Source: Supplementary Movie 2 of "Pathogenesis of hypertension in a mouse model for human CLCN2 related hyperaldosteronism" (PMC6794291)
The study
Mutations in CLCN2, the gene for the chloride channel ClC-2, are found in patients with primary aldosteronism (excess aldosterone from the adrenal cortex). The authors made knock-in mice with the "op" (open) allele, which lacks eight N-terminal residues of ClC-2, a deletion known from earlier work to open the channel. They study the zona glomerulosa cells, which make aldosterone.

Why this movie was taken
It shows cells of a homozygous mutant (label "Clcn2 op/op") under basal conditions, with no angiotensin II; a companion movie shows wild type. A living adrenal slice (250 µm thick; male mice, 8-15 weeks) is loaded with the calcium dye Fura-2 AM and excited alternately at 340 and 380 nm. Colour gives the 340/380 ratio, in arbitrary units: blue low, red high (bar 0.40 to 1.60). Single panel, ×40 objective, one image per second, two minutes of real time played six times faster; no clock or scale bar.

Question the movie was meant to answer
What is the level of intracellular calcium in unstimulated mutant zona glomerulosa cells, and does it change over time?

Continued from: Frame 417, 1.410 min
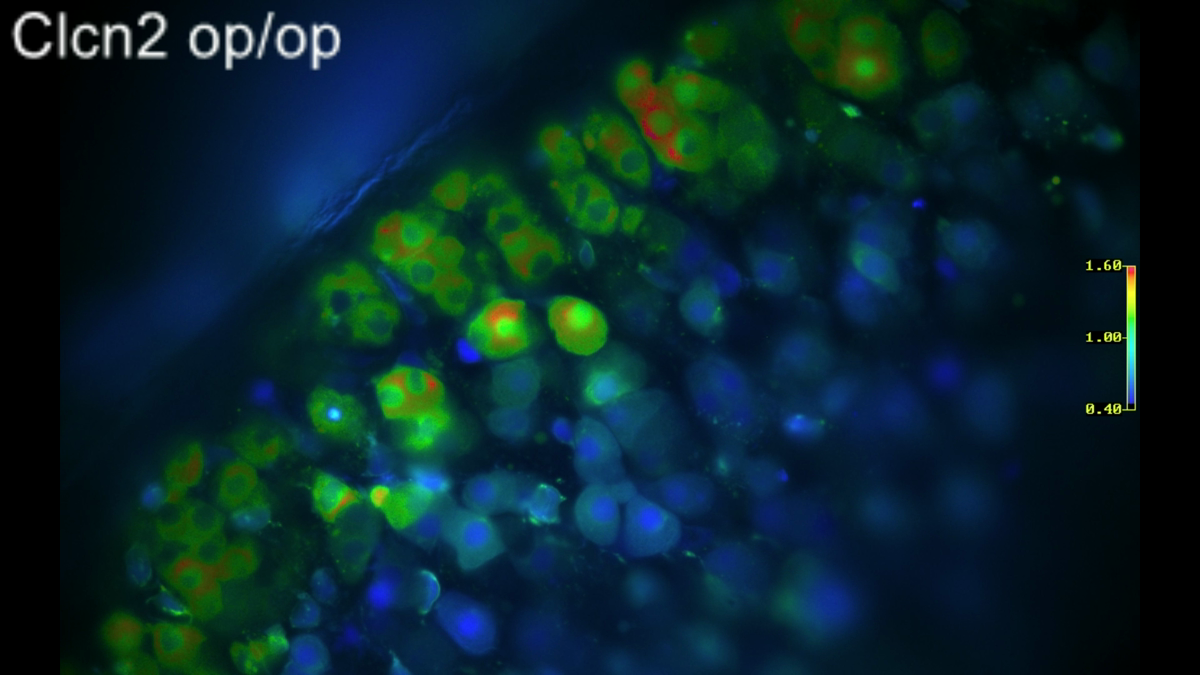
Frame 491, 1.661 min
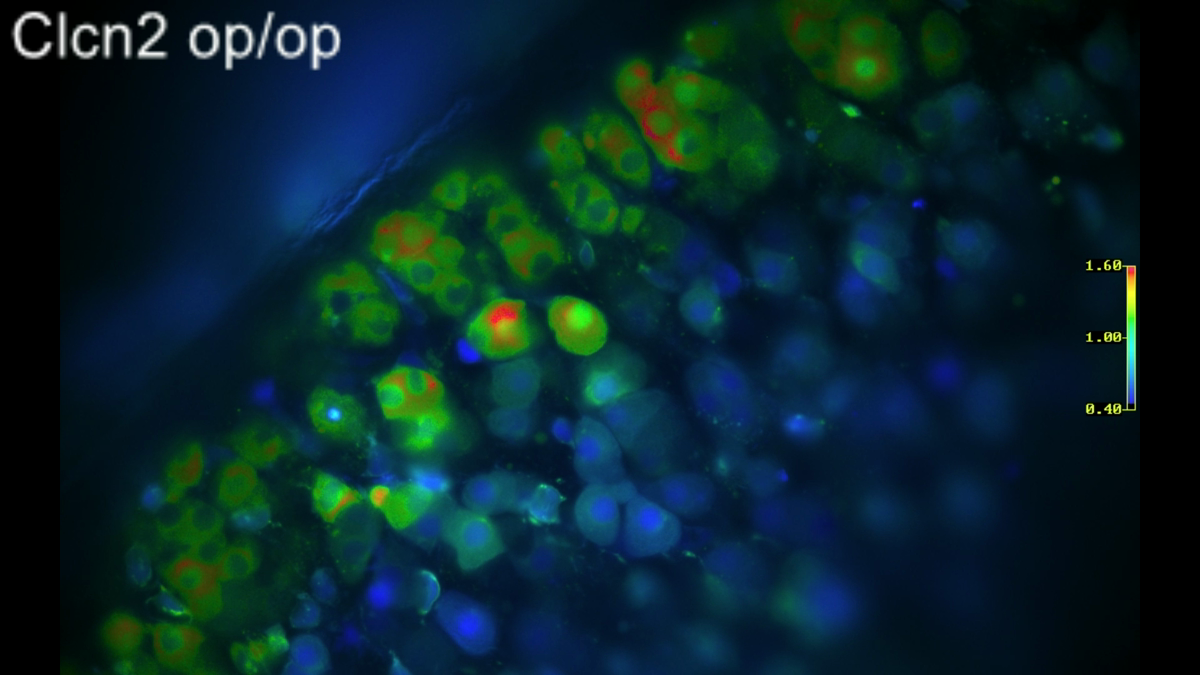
The oscillating cell just inside the clusters has recovered its fast pace at about 100 seconds, without hormone. It fires at 1.427, 1.495, 1.546 and 1.644 min, so the gaps are about four, four, three and then six seconds. The spikes are separate, with calcium falling between them, and the uneven spacing fits a membrane hovering near threshold, probably held there by open ClC-2, rather than a fixed clock. The highest ratio stays in the cytoplasm on the capsular side of the nucleus; this may reflect local entry or stores, or uneven dye compartmentalisation. The neighbour remains steady.

In the rosette followed earlier, a lower cell is up at 1.620 min, then the upper cell at 1.661, its nucleus almost merging with the cytoplasm. This order could reflect spread, but both fire every few seconds, so separate firing is at least as likely.

A deeper cell beside the clusters climbs slowly, from about 0.65 near 1.5 min to about 0.75 by 1.661. The cell below the oscillator that rose earlier is now quiet, and the rest of that zone stays low.

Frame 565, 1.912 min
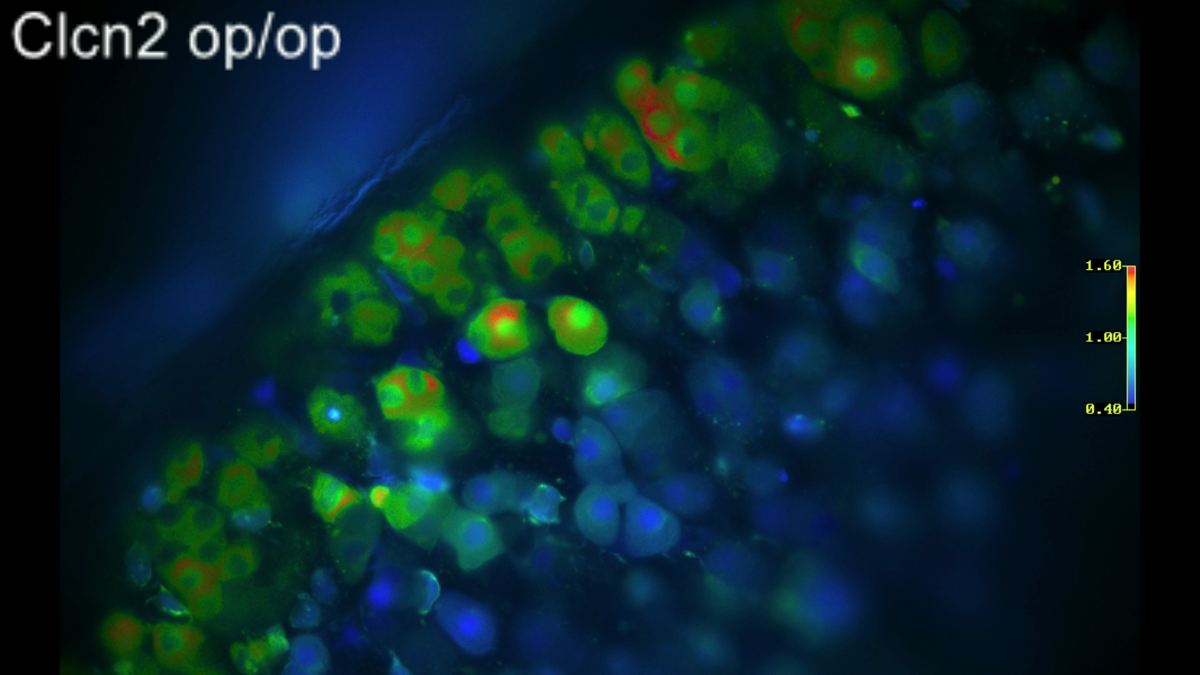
The oscillating cell just inside the clusters is still firing without hormone at almost two minutes, so its activity lasts the whole recording so far. It fires at 1.712, 1.763 and 1.864 min and is near its baseline again by 1.912. The gaps, about four, three and six seconds, are as short as early in the recording, so the drive, probably chloride current through open ClC-2, has not run down. Its neighbour remains steady.

In the rosette followed earlier, the upper cell drops by 1.702 and is raised again by 1.746, while lower members are raised at 1.827 and 1.912 min, again mostly out of step.

The deeper zone is busier than before. The slowly climbing cell beside the clusters peaks at about 0.9 near 1.77 min and declines, a second cell there rises to about 0.95 near 1.90, and the cell below the oscillator rises for the third time, from about 0.65 to above 1.0 by 1.90. Such cells peak about a minute apart or only once, a far slower rhythm than in glomerulosa cells; most others stay low.

Unstimulated mutant glomerulosa cells thus combine high baselines with recurrent spikes, which should favour aldosterone production, though hormone is not measured here.

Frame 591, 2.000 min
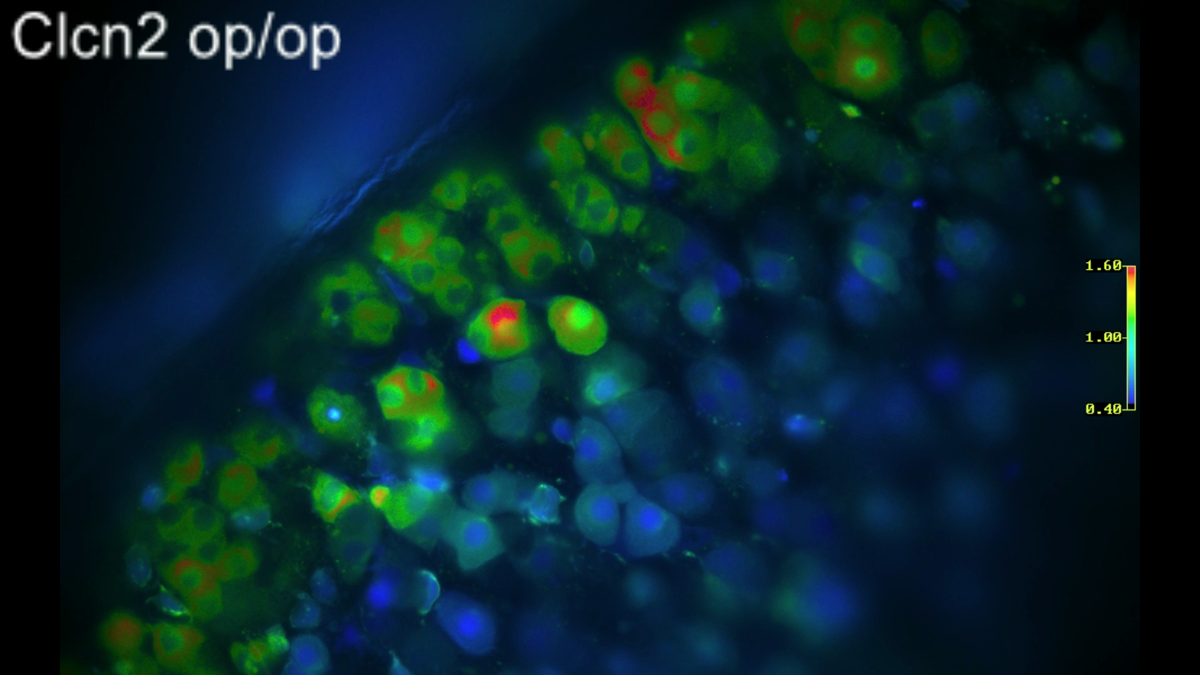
The oscillating cell just inside the clusters ends the recording still firing without hormone. It is near its high baseline at 1.925 min, exceeds the scale within a second at 1.932, falls over two seconds, then exceeds it again at 1.983 and is declining at 2.000. That last gap of about three seconds repeats its faster episodes; over two minutes it fired 26 times, with pauses from about three to eight seconds. The membrane probably stays close to threshold through open ClC-2, although store cycling remains possible. Its neighbour stays steady.

In the rosette followed earlier, the upper cell rises at 1.956, its nucleus almost merging with the cytoplasm, and is lower by 1.969. Over the recording, rosette cells and the oscillator coincide no more often than unrelated timing would give. The two deeper cells that peaked near 1.90 are well down by 2.000, ending transients that lasted about ten seconds.

Resting calcium in these mutant cells is therefore high and, in many, repeatedly spiking with little synchrony. In the companion wild-type movie, glomerulosa ratios stay mostly below mid-scale and show no spikes, while deeper cells read about the same as here. This supports an effect of the mutation on the glomerulosa, though each movie is one slice.

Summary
Zona glomerulosa cells use calcium to drive aldosterone production. Normally angiotensin II or potassium depolarises them and opens voltage-gated calcium channels; here open ClC-2 probably supplies the depolarisation by letting chloride leave. Without angiotensin II, subcapsular clusters held high Fura-2 ratios from 0.000 to 2.000 min, while most deeper, probably fasciculata, cells stayed low. One cell just inside the clusters spiked 26 times from a high baseline, about every five seconds at first (0.064 to 0.319 min), every three to four seconds from 0.553 to 0.837, then slower, with an eight-second pause before 1.159, and faster again to the end (1.932 and 1.983). Fast rises and slower falls fit calcium entry followed by clearance, though store release is possible. Its neighbour stayed high and steady. Many rosette cells made smaller spikes every two to five seconds, out of step with each other. The high level did not run down, and spiking persisted in most active cells, but one cell in a flanking cluster stopped after about 1.07 min. A few deeper cells made large, slow rises.

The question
Resting calcium is high in most visible glomerulosa cells, with ratios mostly about 1.1 to 1.2, and it changes over time in many of them. The movie answers the question largely. The oscillator's cycles are unmistakable, and the rosette spikes, about 0.1 ratio units, stand well above the steady neighbour's variation. Cells alternating about every two seconds may really be faster, because images come once a second. The companion wild-type movie shows glomerulosa ratios of about 0.6 to 0.85 and no spikes, with deeper cells near 0.6 in both, so a difference in display scaling is unlikely to explain the contrast. That supports an effect of the mutation, but each movie is one slice. The level is only relative, because the ratio is uncalibrated and the largest peaks exceed the scale; the channel mechanism needs voltage recordings or blockers.

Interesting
First, the oscillator and its steady neighbour share a genotype but behave differently, and the oscillator sits apart from any rosette in this plane. In other work, glomerulosa cells isolated from their rosettes do not sustain oscillations (PMC7125102), so open ClC-2 may relax that requirement, or the cell may have contacts out of focus. The neighbour may be locked in depolarisation or damaged. Patch recording with calcium imaging, then T-type or L-type channel blockers and store depletion, could test this.

Second, rosette members fire without detectable synchrony at one image per second. In wild-type rosettes, angiotensin II evokes coordinated bursts of spikes at about 0.5 Hz (PMC7125102), so mutant drive may act within each cell and bypass that coordination. Unstimulated slices with a milder ClC-2 mutation, R180Q, show very little activity (PMC6856192), so the strength of opening may decide whether cells fire without hormone. Faster imaging and adding angiotensin II would test this.

Third, several deeper cells make large rises, from about 0.65 to about 1.0, lasting roughly ten seconds or more: one peaks near 0.20, 1.15 and 1.90 min, another near 0.90 and 1.90, another once near 0.95. Slow rises from a low baseline differ from glomerulosa spikes and may reflect stores or another set of channels. Whether they depend on the mutation is unknown; the wild-type movie shows only small, slow drifts there. Zone markers, ClC-2 currents and store depletion would test this.

